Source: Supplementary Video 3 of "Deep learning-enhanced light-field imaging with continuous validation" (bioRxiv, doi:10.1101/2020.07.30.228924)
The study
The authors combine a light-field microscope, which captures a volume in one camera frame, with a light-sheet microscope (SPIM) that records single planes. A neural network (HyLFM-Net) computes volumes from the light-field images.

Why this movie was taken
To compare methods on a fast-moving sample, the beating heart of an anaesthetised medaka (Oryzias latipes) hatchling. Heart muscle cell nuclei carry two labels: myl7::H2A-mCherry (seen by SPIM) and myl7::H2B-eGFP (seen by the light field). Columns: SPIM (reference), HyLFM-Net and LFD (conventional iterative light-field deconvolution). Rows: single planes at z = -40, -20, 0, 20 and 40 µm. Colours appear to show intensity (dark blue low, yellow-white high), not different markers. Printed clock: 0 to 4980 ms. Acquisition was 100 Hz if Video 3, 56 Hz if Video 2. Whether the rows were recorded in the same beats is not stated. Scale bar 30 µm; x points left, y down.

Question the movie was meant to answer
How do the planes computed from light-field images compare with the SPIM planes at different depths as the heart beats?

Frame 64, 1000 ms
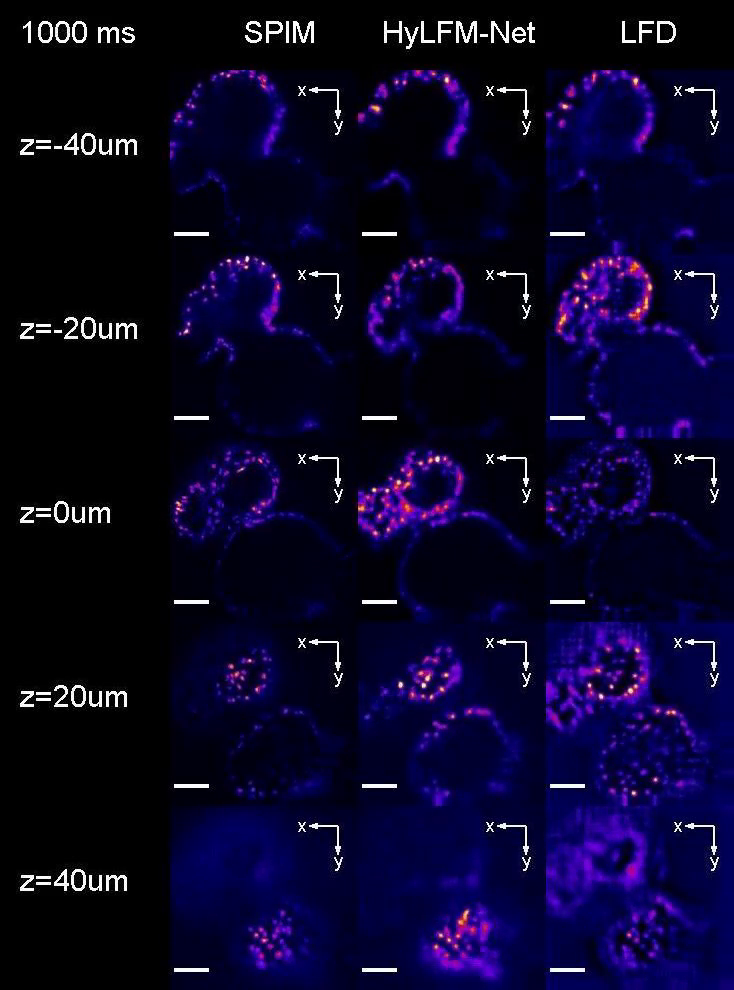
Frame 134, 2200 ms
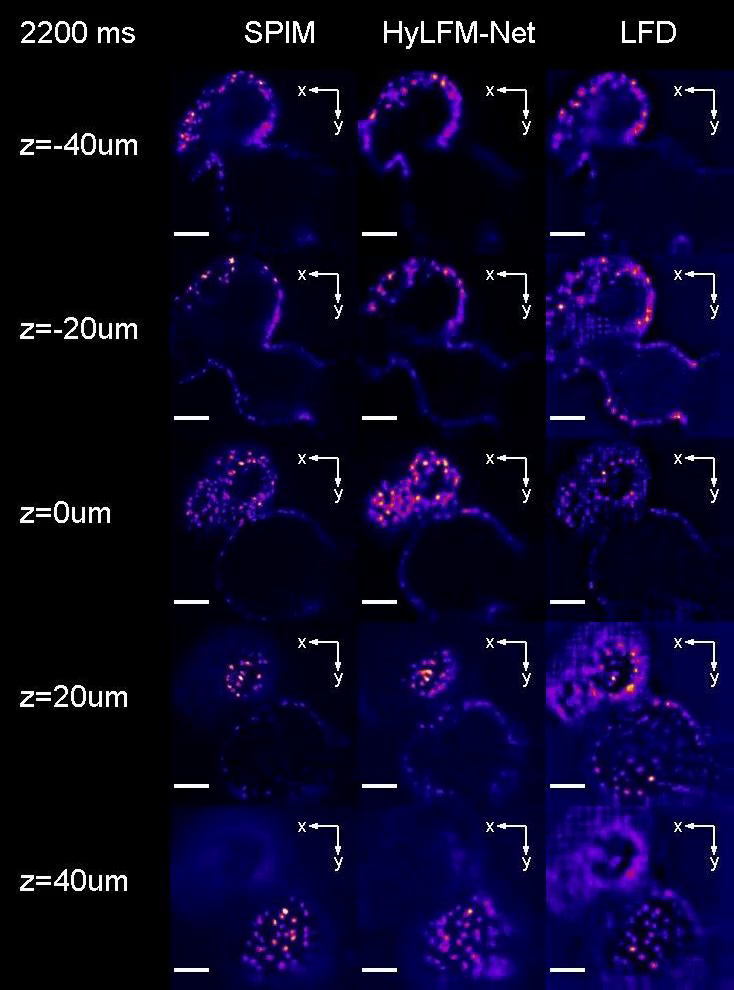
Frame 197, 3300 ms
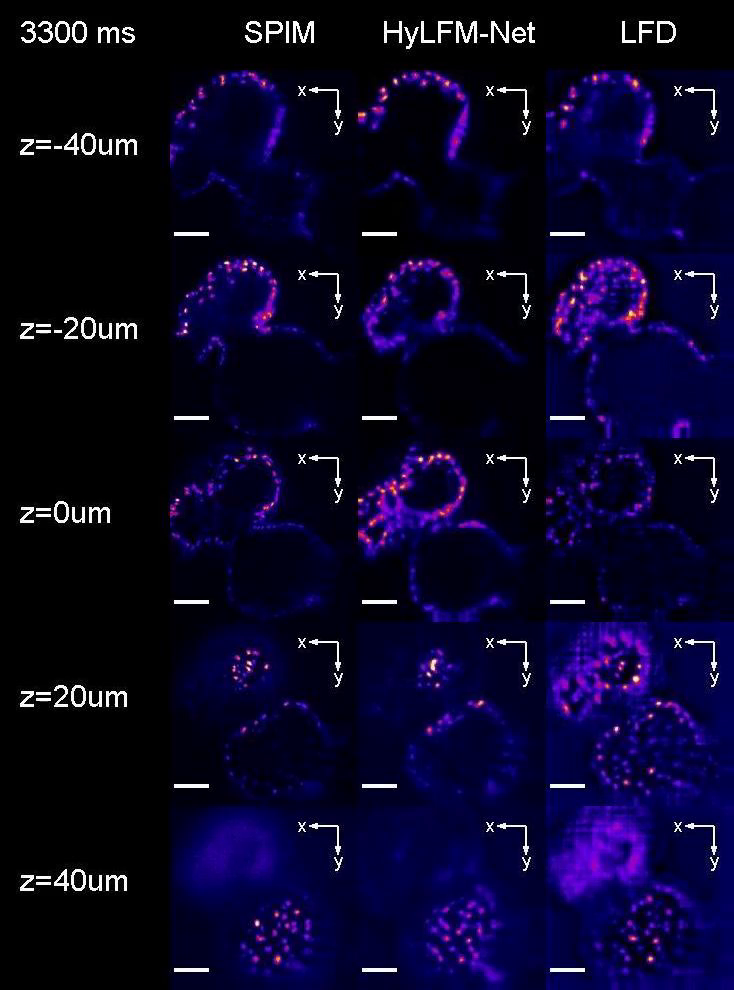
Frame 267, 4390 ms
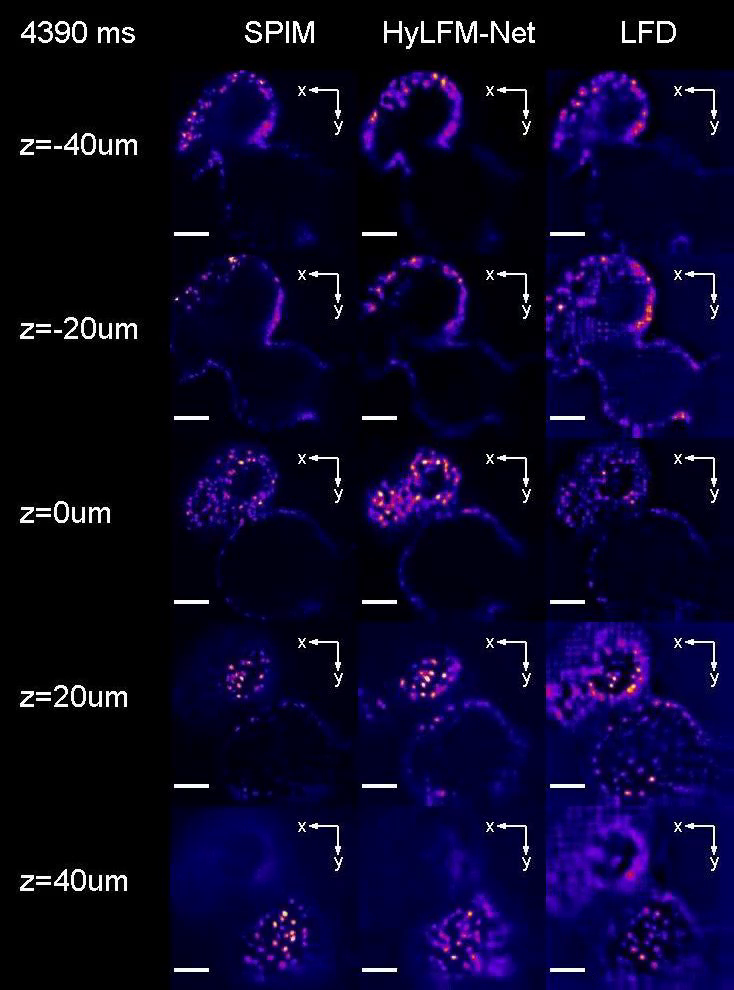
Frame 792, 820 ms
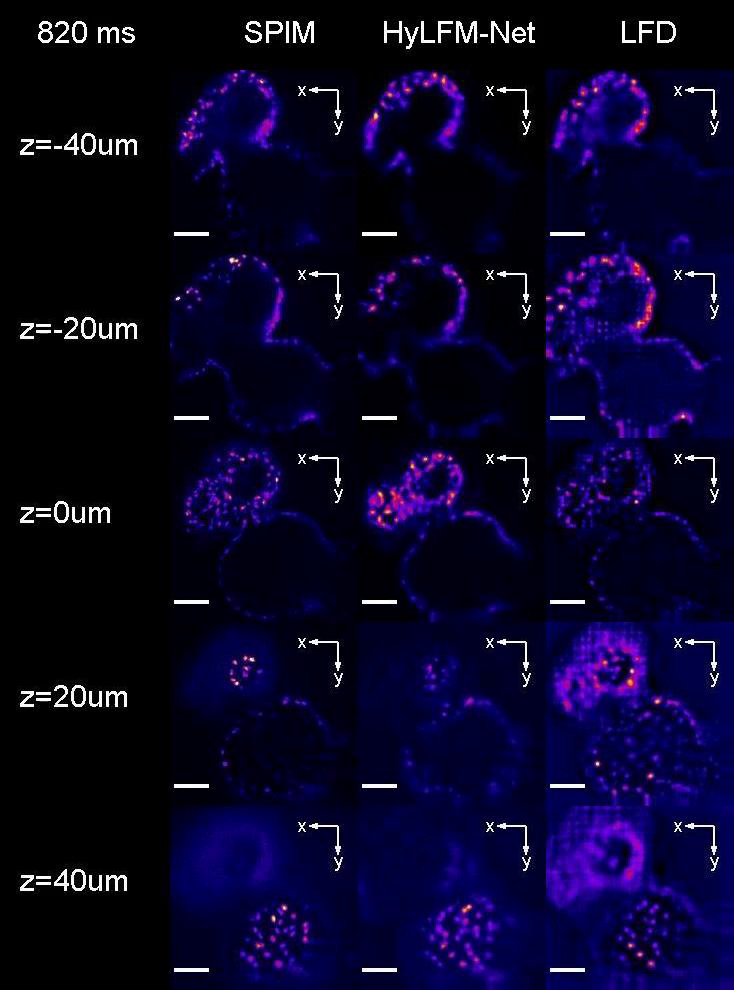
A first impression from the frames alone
The ventricle does most of its widening before the sharp atrial squeeze. In the replay, ventricular nuclei spread from about 500 to 680 ms while the atrium at first narrows only slightly. The atrium draws in sharply from about 640 ms and is smallest near 720 ms. The order repeats at about 4040-4230 ms (frames 2724-2838). Inference: relaxation and recoil may draw blood through an open canal early in filling. Young fish hearts are usually described as filling mainly by atrial contraction, so this order would be unexpected if it reflects flow.

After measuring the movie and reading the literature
Fish ventricle starts widening before atrium squeezes
In three films of beating hearts of newly hatched medaka, part of the ventricle's widening, roughly half in the middle plane, comes before the sharp atrial squeeze, but other planes and the depth direction widen mainly later and blood flow was not seen.

No flow, pressure or lumen volume is visible in these movies, and the word 'most' does not hold up across planes. What holds is the order: in the middle plane the ventricle begins to widen before the atrium collapses.

In the main movie's z = 0 row the HyLFM trace has two steps. Ventricular area rises for about 50 ms, pauses for about 60 ms, then rises again as the atrium shrinks. Above half of the widening came before the atrium lost 10% of its stroke in 10 of 10 beats (52-71%). The light-sheet trace keeps the order but passes half in only 5 of 10 beats, with some trace errors. The panel edge cuts the ventricle from early in its expansion, so the late part may be underestimated.

Video 2 shows the whole heart. At z = 0, 55-63% of the ventricular rise preceded a 15% atrial loss in 8 of 8 light-sheet beats; HyLFM gave 25-55%, above half in 4 of 8. At z = +20 the result is opposite: at most 20% in 9 of 9 light-sheet beats. Video 1 shows why one plane misleads. At the atrial peak, ventricular width has made 33-88% of its rise, above half in 12 of 13 beats, but depth only 25-44%, above half in none. The ventricle widens early and deepens late.

A shift of the whole heart does not explain wall-to-wall widening. A crude sum of the available sections in Video 2 puts 46-51% of ventricular growth before the sharp squeeze, while the atrium has lost 12-16% of its stroke. That suggests partial early filling, with some slow atrial emptying. Recoil, venous flow through the atrium and an open canal are untested. Shape change at constant volume is not excluded.

The source paper does not report this: its text, Figure 2 and Supplementary Figures 7 and 8 show image quality and single time points. Fish filling with an early and an atrial wave is already known from zebrafish Doppler, where the atrial wave dominates (PMC5278526). The nearest medaka paper names a single combined period of atrial contraction and ventricular dilatation in embryos (PMC3936829); I did not view its curves. What may be new is only the size of the early step in hatchlings.

I give 0.75 to a real early filling step in these movies and 0.25 to its being more than half of filled volume. The original light-field volumes, segmented for the lumen of both chambers, would decide it; labelled blood cells would show the source.

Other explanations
1) Change of section plus motion in z, with little true filling. For: strong plane dependence (z = +20 and depth late). Against: wall-to-wall width in Video 1 and sections at z = 0 grow early, lower z edge moves slightly outward. As full explanation 0.15; as inflating the single-plane number 0.8.
2) Early blood comes from slow atrial emptying rather than flow through a full atrium. For: summed atrial sections lose 12-16% of stroke early, and z = +20 loses about 35% of its stroke early (4998 to about 4000 of a fall to 2122 µm²). Against: z = 0 is still within about 2% of its maximum at -89 ms, and the early ventricular gain in summed sections exceeds the atrial loss about threefold (about 3080 versus 920 µm² at -71 ms); incomplete planes make this weak. 0.35.
3) Ventricular shape change at constant volume, including isovolumic relaxation and wall thinning: not excluded without lumen volume; 0.15.
4) Reflux from the outflow: not assessed; 0.05.
5) Network artefact: SPIM shows the same order; 0.02.
6) Tricaine and agarose may alter timing; no unanaesthetised control.
The rivals overlap and do not sum to one.

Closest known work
Nearest: PMC3936829 (passages read), medaka embryos at stage 34, external diameters of both chambers and canal from high-speed imaging. Same: species, chamber timing. Differs: embryos; names one combined 'atrial contraction and ventricular dilatation period'; no early step in passages read; its curves were not viewed, so an early step could be plotted there.
PMC5278526 (passages read): zebrafish Doppler shows E and A inflow waves with A dominant (E/A 0.2-0.3 in adolescents, 0.06 in adults). Two-step filling in a teleost is therefore known. Differs: species, age, and inflow velocity, which is not comparable to wall area.
PMC8284633 (passages read): zebrafish 3-5 dpf hybrid light-field/light-sheet with labelled blood cells, fast diastolic flow; no early/late split in passages read.
PMC8221393 (passages read): zebrafish chamber volume curves 2-5 dpf, atrium and ventricle inverse; figures not viewed.
PMC5679653 (passages read): zebrafish ventricular volume curves; weak-atrium mutant volume variation nearly in phase with wild type.
PMC10283270 (passages read): 4D nuclear-labelled zebrafish heart, no filling split.
PMC6826023, PMC6463151: search listing only.
Left as new: only the size and timing of the early widening in hatchling medaka.

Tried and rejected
First atrial trace jumped to the ventricular wall, then was constrained; SPIM jumps remain. Ray measurement in the main movie was rejected for both columns: SPIM found only 2-4 beats with implausible periods, and HyLFM ventricular rays were non-monotonic (fractions 58-75% at z = -20 and 84-100% at z = 0 are not used). Fixed-centre free-wall rays in Video 2 (63-75% at the outermost far atrial wall) can be inflated by motion of the chambers apart and gave a noisy atrial trace at z = -20; they are kept only as supporting. Video 1 yz ventricular depth was flat and the atrial z edges noisy. HyLFM atrial areas at z = 20 and 40 in Video 2 are noisy. Main-movie rows peak at different times, so they were not summed. Video 2 times assume 17.86 ms per step (56 Hz) and its pixel scale is approximate. No test with atrial contraction blocked, flow, or an unanaesthetised heart can be run here.

